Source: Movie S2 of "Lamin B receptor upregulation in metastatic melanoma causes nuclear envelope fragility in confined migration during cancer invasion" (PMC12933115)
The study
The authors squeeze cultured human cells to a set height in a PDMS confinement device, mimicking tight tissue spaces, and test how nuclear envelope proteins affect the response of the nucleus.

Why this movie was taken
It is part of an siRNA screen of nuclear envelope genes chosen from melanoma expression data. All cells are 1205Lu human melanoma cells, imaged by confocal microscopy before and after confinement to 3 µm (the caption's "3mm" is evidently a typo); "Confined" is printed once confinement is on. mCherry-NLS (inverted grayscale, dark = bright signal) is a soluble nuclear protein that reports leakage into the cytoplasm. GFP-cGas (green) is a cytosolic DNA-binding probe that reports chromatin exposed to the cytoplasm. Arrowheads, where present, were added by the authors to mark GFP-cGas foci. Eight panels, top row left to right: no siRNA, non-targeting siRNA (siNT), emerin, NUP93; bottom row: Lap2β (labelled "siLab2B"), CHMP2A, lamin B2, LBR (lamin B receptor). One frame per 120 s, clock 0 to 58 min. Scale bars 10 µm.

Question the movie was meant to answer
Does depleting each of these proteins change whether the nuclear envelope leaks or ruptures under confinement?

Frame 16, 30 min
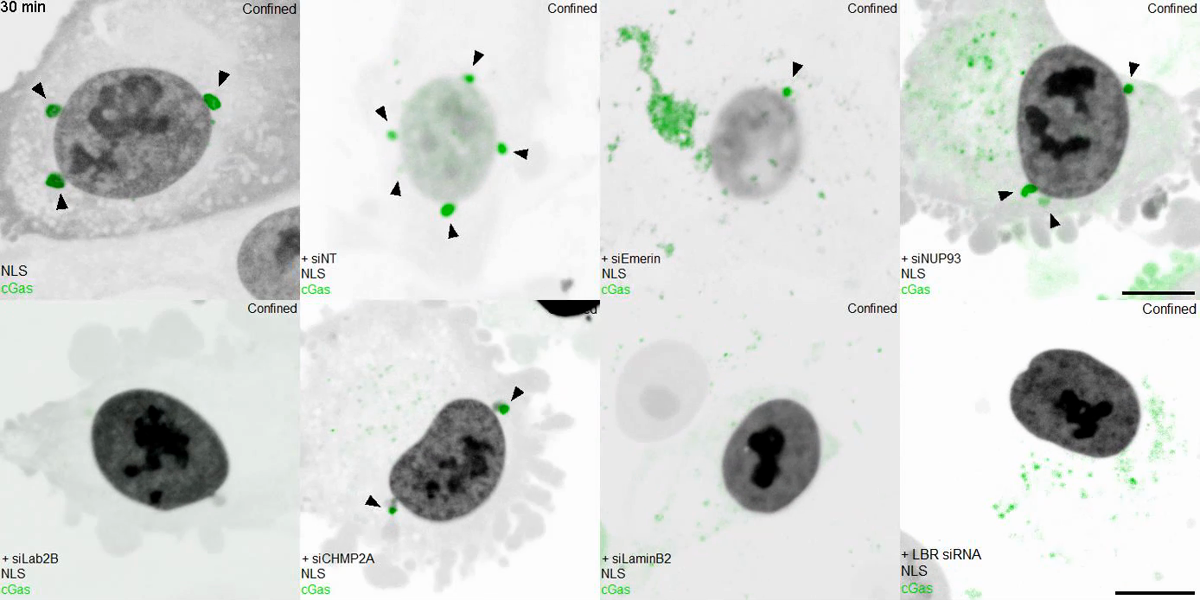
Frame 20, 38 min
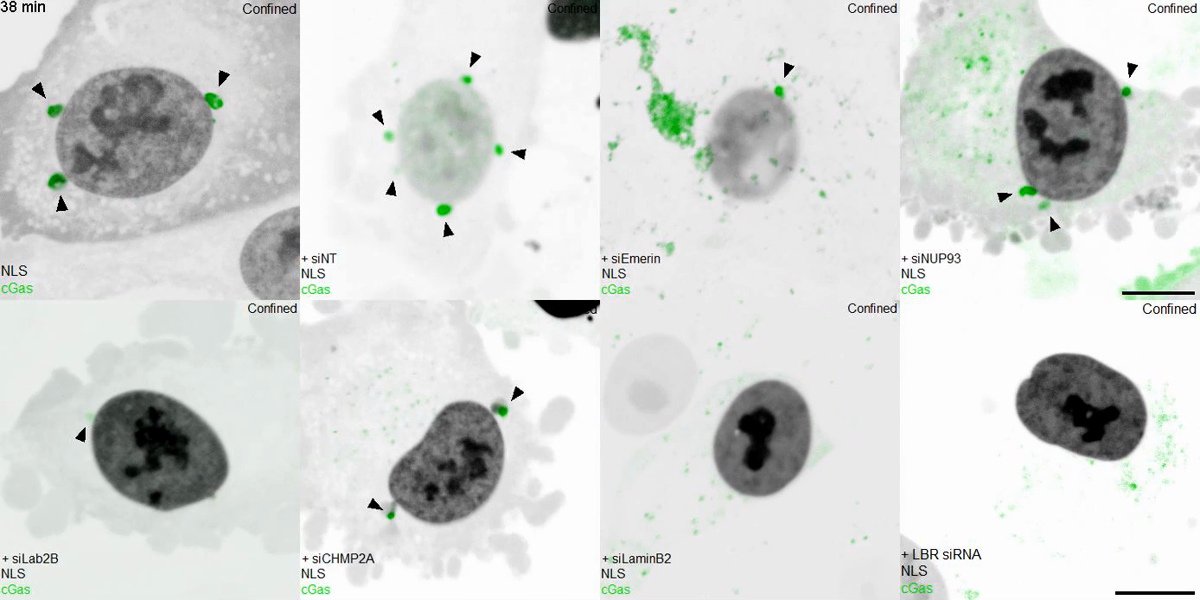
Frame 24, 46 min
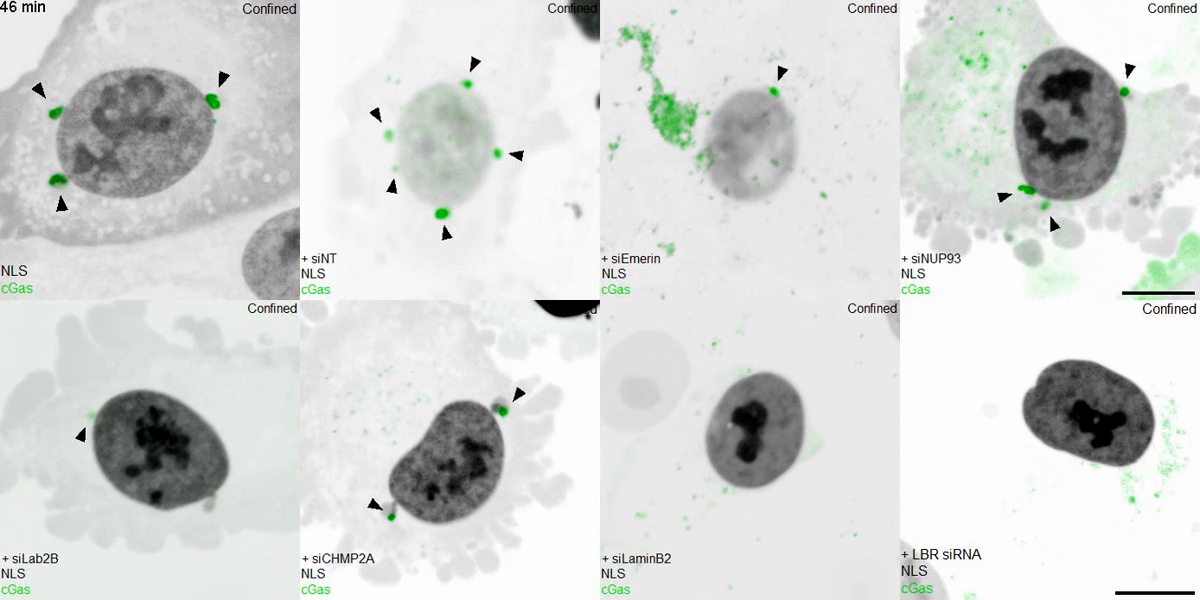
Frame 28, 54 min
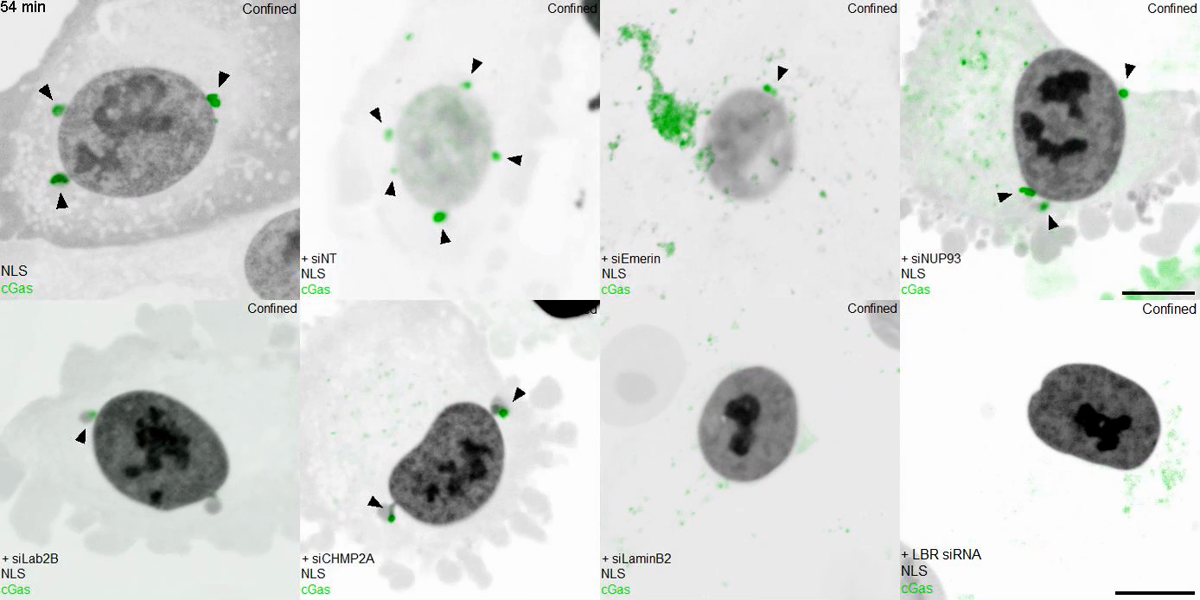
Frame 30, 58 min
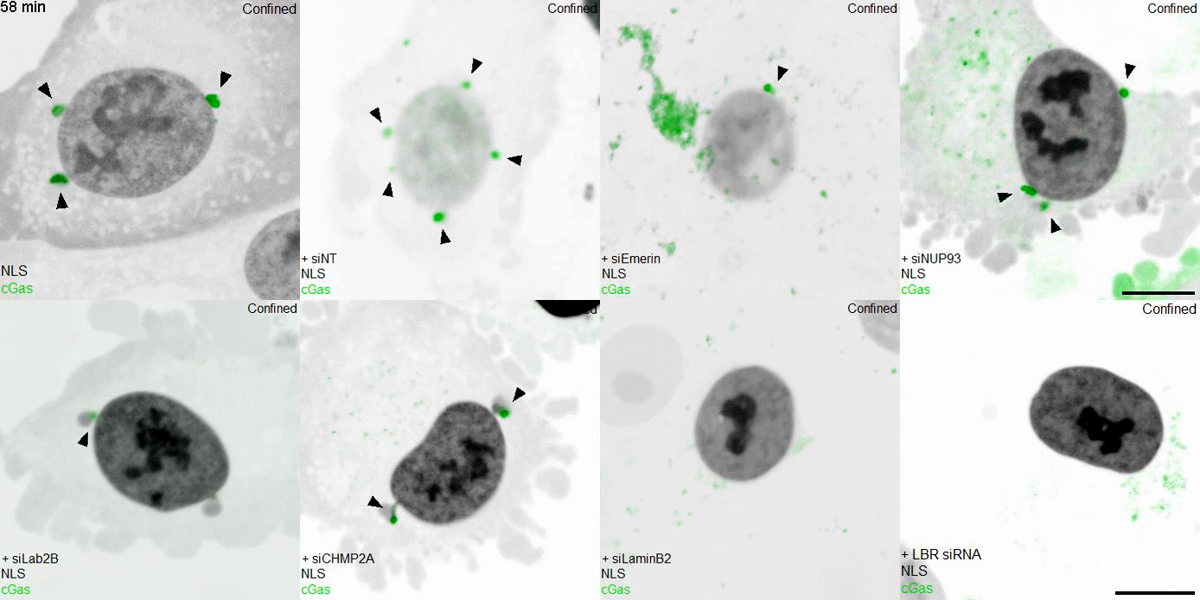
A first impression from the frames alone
One herniation site fills, empties and fills again. Seen: after the long herniation is lost at 24 min, a small NLS bulge grows from about 30 to 36 min, is gone at 38 min, and returns from about 42 min. The main nucleus looks unchanged. Inference: the same weak spot may reseal, repressurise and tear again, like a relief valve. Nuclear blebs are known as sites of repeated rupture, but an inflation cycle lasting minutes under constant confinement is less familiar.

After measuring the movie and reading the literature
A nuclear bulge bursts and inflates again
In two of eleven squeezed cancer cells whose nuclei ruptured, a bubble on the nucleus burst, grew back at or beside the same spot within minutes and was lost again, which suggests that the tear can close long enough for pressure to rebuild.

When a cell is pressed flat, its nucleus pushes membrane bubbles (blebs) through weak spots. A bleb that bursts releases the nuclear reporter NLS and exposes DNA that cGAS binds. Is a burst site finished, or can it be used again?

Counted over the movies, refilling followed by a second loss occurred in 2 of 11 ruptured cells, about 2 of 26 burst sites. It is real but occasional. Whether membranes actually sealed cannot be tested here, because no membrane or repair marker was imaged.

In the Lap2β-depleted nucleus a long bleb grows to 20 min and is lost by 24; a second reaches 296 px at 36 min and is gone at 38; a third reaches 305 px at 58 min. All three leave from one neck, constant within 1-2 px. The nucleus keeps its area and position between 36 and 38 min, so focus is not the reason. A faint cGAS signal appears at the neck in that frame and stays, which favours a burst over drainage. The other side of this nucleus also bursts, gains cGAS and grows a new bleb, not yet lost at the end.

It does not need Lap2β depletion. In Movie S6 a vehicle-control cell bursts at 2 min, grows a new bleb beside its cGAS focus at 5-7 min and loses it at 8 min. Nuclear NLS stops falling while the bleb inflates and falls again after its loss, as expected if the barrier returns and fails. CHMP2A-depleted sites refill faintly, without a second burst.

Several measurements go the other way. In the Lap2β cell nuclear NLS kept falling while the second bleb grew, and no cytoplasmic pulse followed its loss; an open second site, bleaching and the bulge's small size could explain this, but the leak-pause evidence rests on one cell. Control, NUP93, PC-3 and DMSO burst sites did not refill in the frames viewed.

My reading, at about 0.7 for these two cells, is burst, recovery of a barrier, inflation and second burst. A leaky bleb that was never sealed remains the main rival, and in S6 a new spot beside the old. 'Relief valve' overstates two losses.

The passages read describe blebs growing until they burst, or resolving in LBR-depleted cells; the figures opened plot per-cell rupture and bleb size, not repeats. Repeated rupture within one bleb is already known in fibroblasts. What remains new is disappearance and regrowth within minutes under fixed confinement.

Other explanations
1. Bulge leaves the focal plane. Against: nucleus, centroid and nucleoli unchanged; neck cGAS appears in that frame; regrowth starts as a bud. About 0.07.
2. Bulge drains back into the nucleus (the paper says LBR-depleted blebs 'often resolved'). Against: neck cGAS at that frame (faint); in S6 nuclear NLS drops at the loss, the opposite of drainage. About 0.1 for Lap2β.
3. Never sealed: leaky bleb filling faster than it leaks. Fits the continuing nuclear NLS fall in the Lap2β cell and the faint CHMP2A clouds; S6's leak pause argues against it there. About 0.25.
4. New bleb from a neighbouring weak spot. Lap2β neck position is constant within 1-2 px, so any second spot lies within about 0.3 µm, near the optical limit. In S6 the second bleb sits beside the cGAS focus, so it stays open there. About 0.15 for Lap2β, 0.35 for S6.
5. Splice or display artefact. Below 0.02.
Rivals overlap, so these do not sum to one.

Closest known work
Nearest, opened by keyword: PMC13761373, 'Nuclear blebs are rupture-prone plastic deformations'. Same: multiple NLS ruptures of one nucleus, all in the same bleb (their Fig. 2A), and blebs as persistent rupture sites. Differs: mouse fibroblasts, no imposed confinement in the passages read, blebs lasting hours. Left as new: under constant 3 µm confinement the bleb itself disappears and regrows within minutes, with cGAS at or beside the neck, in 2 cells.
Not opened (search openings only): PMC12669966, rupture history and lamin B1 loss in blebs; PMC8657813, ESCRT/BROX resealing of transient ruptures, a possible mechanism; PMC9617480, BAF, cGAS and lamin C at rupture sites; PMC12583611, nuclear actin limits chromatin leakage after confined rupture. Denais and colleagues 2016 and similar work on rupture and repair are known from memory and were not tested.

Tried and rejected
Focus or drift: rejected. Different neck: rejected to within 1-2 px. Cytoplasmic pulse at 38 min: not seen, too small to decide. Leak pause in the Lap2β cell: not seen. Lap2β-specific cause: rejected by the S6 control. Ubiquity: rejected; no refilling seen at burst sites of the no-siRNA, siNT and NUP93 cells, the S1 1205Lu cell (every frame 13-44, later frames sampled), the PC-3 cell (frames 164-194) and the S7 DMSO cell (frames 2-28). T47D and emerin (first-stage sheets only) were checked less closely and could hide brief refills. Search for bleb inflation and deflation: no direct match.

